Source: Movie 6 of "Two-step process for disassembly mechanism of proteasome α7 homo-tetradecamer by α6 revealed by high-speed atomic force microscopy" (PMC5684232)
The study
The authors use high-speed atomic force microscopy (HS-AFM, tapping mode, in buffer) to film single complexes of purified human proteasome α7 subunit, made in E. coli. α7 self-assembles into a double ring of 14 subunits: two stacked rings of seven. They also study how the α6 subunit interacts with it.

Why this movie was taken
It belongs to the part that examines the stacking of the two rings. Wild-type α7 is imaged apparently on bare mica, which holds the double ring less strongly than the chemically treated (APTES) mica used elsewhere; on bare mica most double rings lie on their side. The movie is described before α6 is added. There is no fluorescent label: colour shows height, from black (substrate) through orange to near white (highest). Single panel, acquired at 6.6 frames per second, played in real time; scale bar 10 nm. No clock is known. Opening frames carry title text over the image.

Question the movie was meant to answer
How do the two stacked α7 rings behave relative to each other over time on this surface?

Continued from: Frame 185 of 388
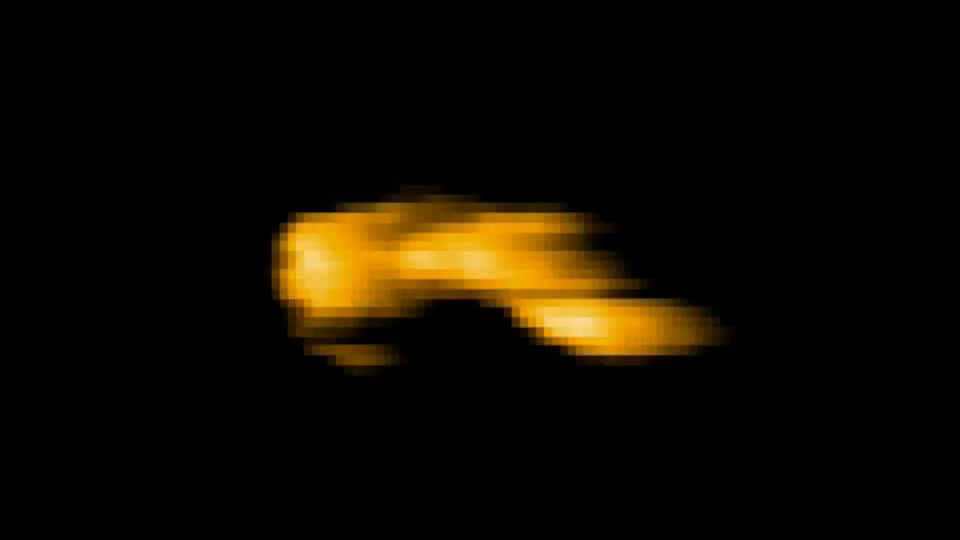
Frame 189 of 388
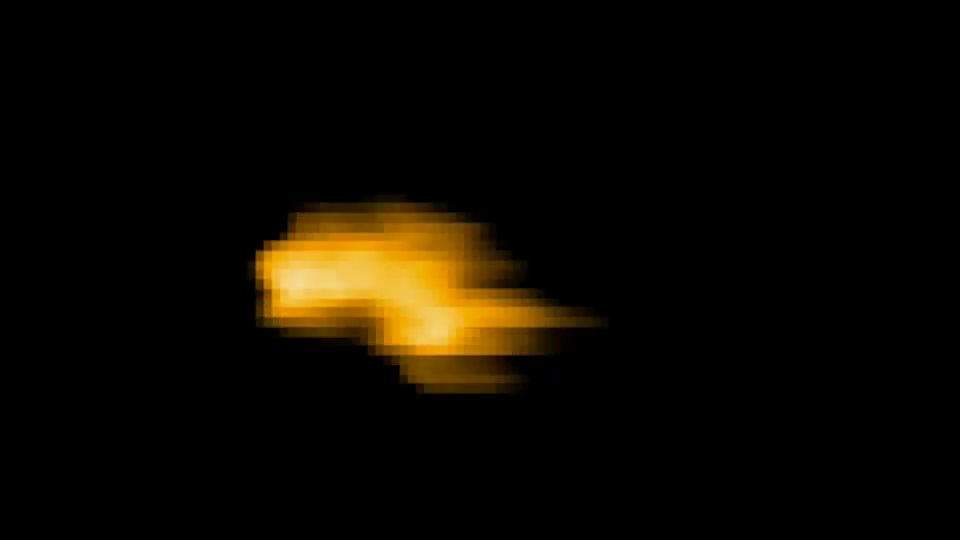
The two α7 rings are in contact again, more closely than in the previous scan, so a ring that had fully separated can come back to its partner. The slice that lay displaced about 7 nm outward is gone. The mobile ring's high end now sits roughly 10 nm further in than that slice, while the other ring stays within about 2 nm of its place, so one ring moved rather than the field drifting. A continuous high band fills the former dip, and no bare mica lies between them.

This makes arrival the simpler reading of the earlier mid-scan jump, though a brief departure and return still fits.

The band is bent and its two high points remain about 10 nm apart, wider than the 5 to 6 nm of the stacked pair. The rings have therefore probably met obliquely, through part of their interface, and not yet settled face to face. Ragged, abruptly stepped lines on the mobile side suggest it is still moving, although poor tip tracking could contribute.

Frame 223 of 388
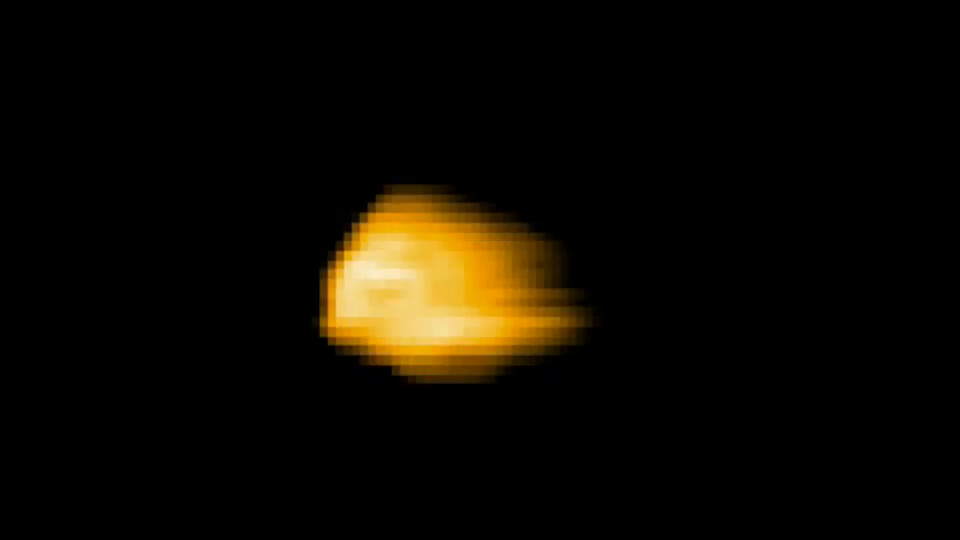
The two α7 rings close from their oblique contact into one compact body and stay together, so the separated pair has probably re-stacked. The bend disappears by the first new view. Two high patches then lie about 6 nm apart, down from 9 nm and matching the spacing before the break. No free ring is visible, and no gap reaches the mica in any later view. One ring tipped over the other remains possible, because subunits and ring faces cannot be identified.

After this fast closure, the pair reorients without reopening. Its outline broadens from roughly 10 to 12 nm and becomes angular, while the patches merge and redistribute, probably by rolling or tilting on the mica. It ends about 17 by 12 nm, close to its initial size. A final shift of about 3 nm could be sliding or drift, as no neighbour remains for reference. The small central dip is too shallow and brief to identify a pore.

Recovery of the original size and spacing suggests that both rings survived separation with their mating surfaces largely intact.

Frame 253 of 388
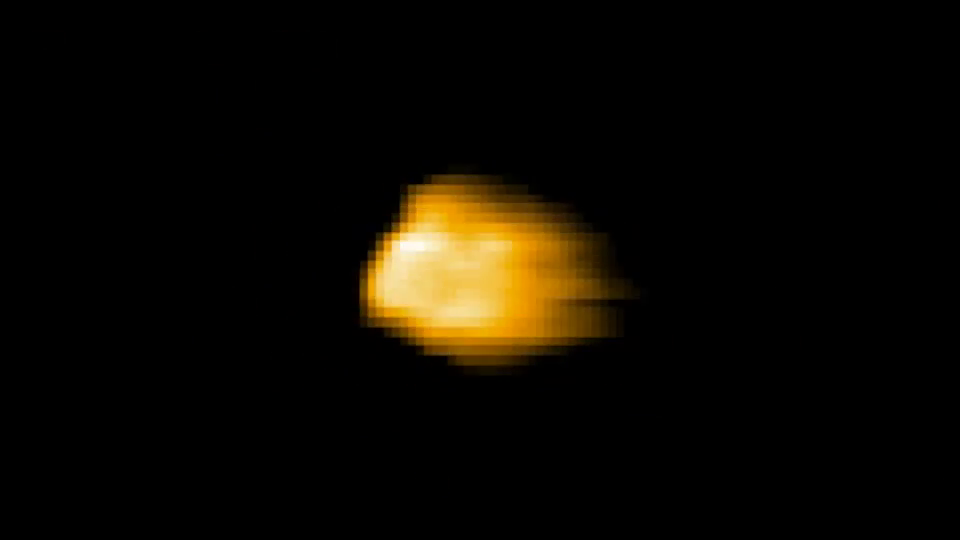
The re-stacked α7 pair holds together through this stretch, so the contact it regained outlasts the brief closure that followed the first hinge-like opening. In every view sampled, the complex is a single body of about 17 by 12 nm, with no free ring beside it and no gap reaching the mica. Repeated scans prevent me from giving this state a lifetime, but the views are clearly not all copies.

The pair still moves slightly as a unit. Its high patches blur, then return as two maxima about 5 nm apart, separated by a shallow dip. This spacing recurs and suits two rings on edge, supporting re-stacking over one ring simply lying on the other, although ring faces remain unresolved. The complex also steps sideways by about 2 nm midway with its outline largely kept; this could be sliding or drift. A spot near one end becomes highest in the last view only, probably a slight tilt rather than renewed opening.

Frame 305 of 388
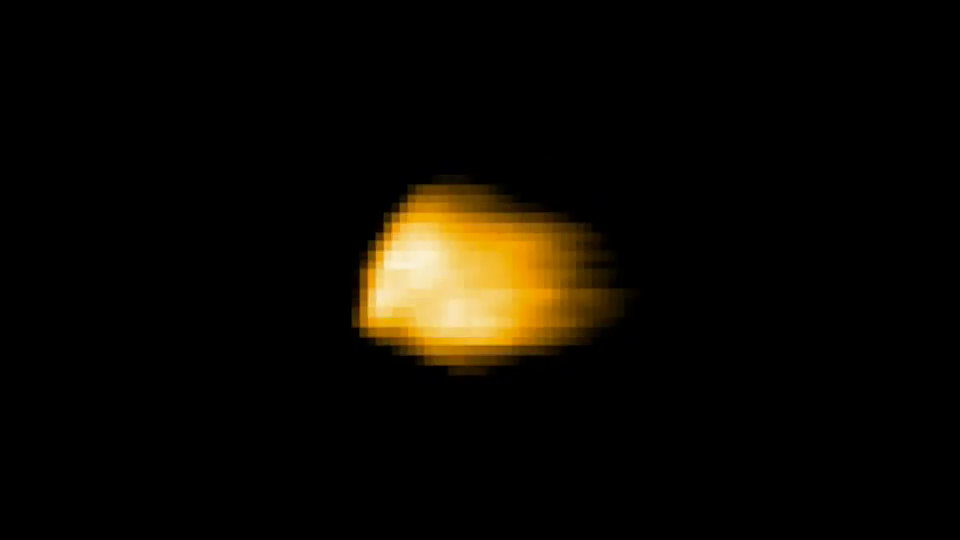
The re-stacked α7 rings remain together, and the pair now seems to rest in a preferred pose on the mica. Most views show the same tapered body, about 17 by 12 nm, at nearly the same place, with two high patches about 5 nm apart and only a shallow dip between them. The recurrence of that spacing further supports two rings on edge, although their faces are still unresolved.

Two successive scans, about 0.3 s, depart from this pose: the high end shifts outward by about 1 nm, the whole body sits about 2 nm to one side, a shallow notch forms at the margin, and in the second scan the body narrows to roughly 10 to 11 nm. By the next scan, the usual outline and position are back, which argues against drift. The pair probably rocked on its mica contacts, or one ring briefly sheared slightly against the other, before returning. The notch lies at the margin and does not cut through the complex, so this is not another hinge opening or dissociation. The regained interface apparently tolerates such motion without breaking.

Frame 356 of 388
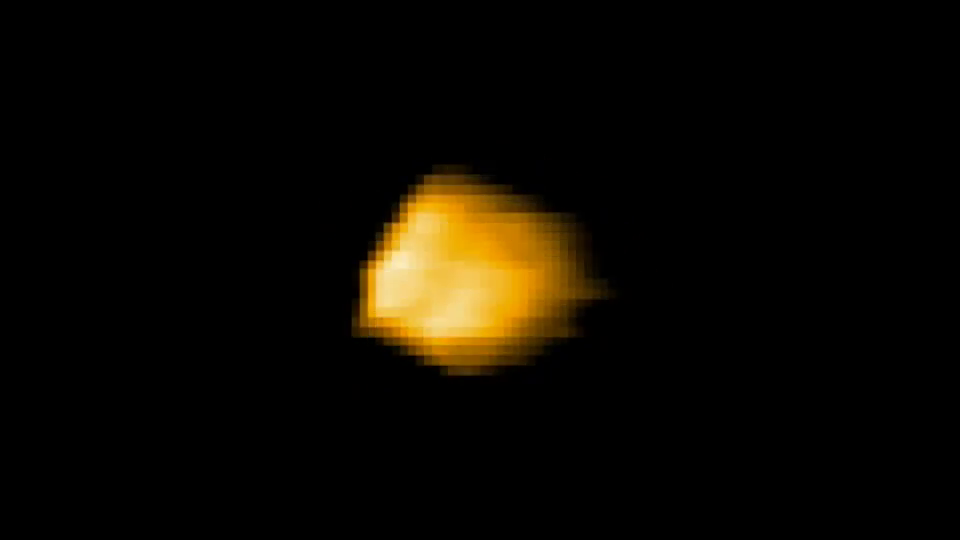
The re-stacked α7 rings stay joined while the pair swings into a second pose on the mica and back again. The body narrows slightly, from roughly 12 to 11 nm, its high end moves outward by 2 to 3 nm, and the margin there reverses its slant. The next several scans, which differ in detail, keep this shape for over a second. The margin then stands nearly upright before the original tapered outline returns at almost the same place, which argues against drift. Just before that return, one isolated tall line appears about 2 nm beyond the body, across bare mica. It could be a slice of the pair caught in a jump of a few milliseconds, or a tip glitch; one line cannot decide.

The departure I described earlier was therefore probably an earlier visit to this second pose, so "one preferred pose" was too simple: the pair seems to alternate between at least two. Swivelling or rocking of the whole pair on its mica contacts is the likeliest cause, with thermal energy and perhaps the tip pushing it. Shear of one ring against the other remains possible.

The high patches merge and return about 5 nm apart, and the marginal notches never cut across the complex, so the interface did not visibly reopen.

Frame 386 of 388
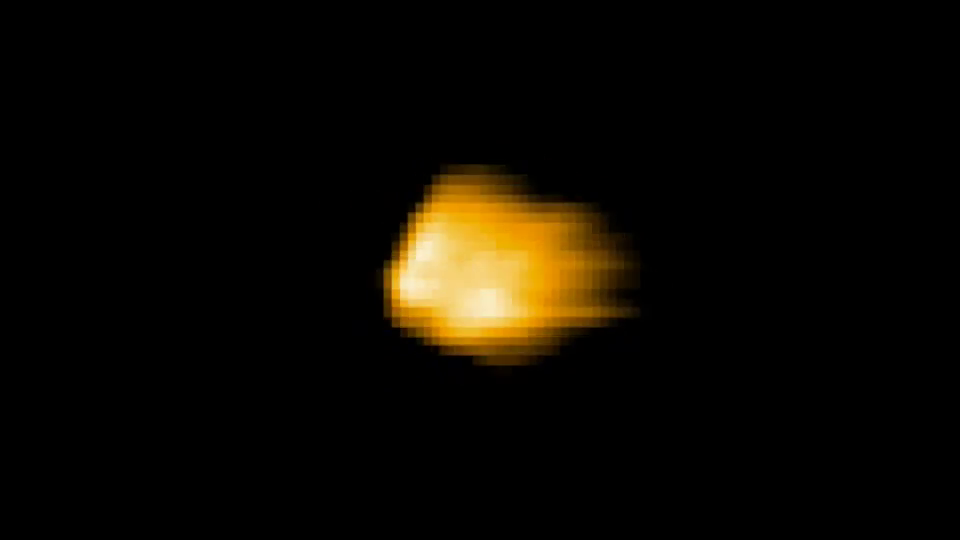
The re-stacked α7 rings stay together to the end of the recording, with no further hinge opening. Every view shows one tapered body with no free ring and no groove down to the mica. The high patches blend and sharpen again, ending about 5 nm apart across a shallow dip, the spacing that suits two rings on edge. The pair creeps about 2 nm toward the streaked flank while a small pointed corner rounds off. This is probably slight sliding or rocking on weak mica contacts, although drift cannot be excluded without a neighbour.

Across the movie, the ring-ring interface opened partly, closed, broke fully and re-formed, while each ring appeared to remain compact. Contacts within a ring therefore seem to outlast those between rings, and separation is reversible. In principle, such openings could expose the interface to α6, but none is present here. One molecule, repeated scans and possible tip force leave the natural rate unknown.

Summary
Human α7 subunits form two seven-membered rings, stacked through non-covalent contacts that need no ATP. Thermal motion, perhaps aided by tip force, moves them on mica. The first 60 frames hold one scan, so they say nothing about stability; afterwards a new scan appears every 4 to 5 frames, about 0.15 s at the stated 6.6 per second. Until frame 159 the pair rocks and reshapes but stays joined. From 163 to 168 it opens like a hinge into a V. At 172 it is compact again, and at 176 it reopens more widely. At 180, two compact bodies, probably single rings, stand about 22 nm apart with bare mica between them, together carrying about the signal of the former pair. One is back against the other at 185, jumping mid-scan, and they meet obliquely at 189. From 193 they form one body near the original size, which persists to 386 while rocking between at least two poses. Full separation fills one scan, probably no more than 0.3 s, and opening to renewed contact takes under a second.

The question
The two α7 rings stay stacked most of the time, but they can hinge open, separate and re-associate. The movie answers this partly: it shows clearly that such an excursion occurs, but not how often. Frames 163 to 168 show partial opening, 172 a brief closure, 176 wider opening, 180 complete separation, 185 and 189 renewed contact, and 193 to 386 the regained compact body. Ring identity is inferred from size, number, conserved signal and continuity, since subunits are not resolved. Correct face-to-face re-stacking is likely, because the 5 to 6 nm spacing of before the break recurs, but unproven; another pair in the paper's wobbling movie usually shows peaks farther apart, near 8 to 9 nm. One molecule gives no natural rate, and high-speed AFM tips can disrupt even some streptavidin-biotin bonds (PMC7496922).

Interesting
1. The interface opens from one side before breaking (168, 176). Contacts may fail sequentially, making partly open states accessible to α6. Cryo-EM independently found an offset form and a clam-like form open by about 40° in solution (PMC8123668), so the hinge is unlikely to be only a surface effect. Good confidence in the hinge, low in its role here. The paper's cross-linked α7-S96C pair, filmed with α6, stayed one body in the views checked, but conditions differ. Test by imaging wild-type and cross-linked pairs without α6 at several tip forces.

2. Closure at 172 fails quickly, whereas the later one lasts, after an oblique encounter (189). Rings may need to reach correct rotational register, or the face presented, before locking. Low confidence, as one event could be chance. Test by collecting closed lifetimes from many molecules, looking for two populations, and marking ring faces with a bulky tag.

3. A ring about 22 nm away returns rather than escaping. In solution, neutron scattering detected no ring exchange for 14 h between deuterated and ordinary α7 (PMC4677347). Full separation may therefore be rare without a surface or tip, or partners may rebind before they can exchange, with mica keeping them close here. Moderate confidence in return, low in mechanism. Test by comparing separation and recapture across surface adhesion and tip force.

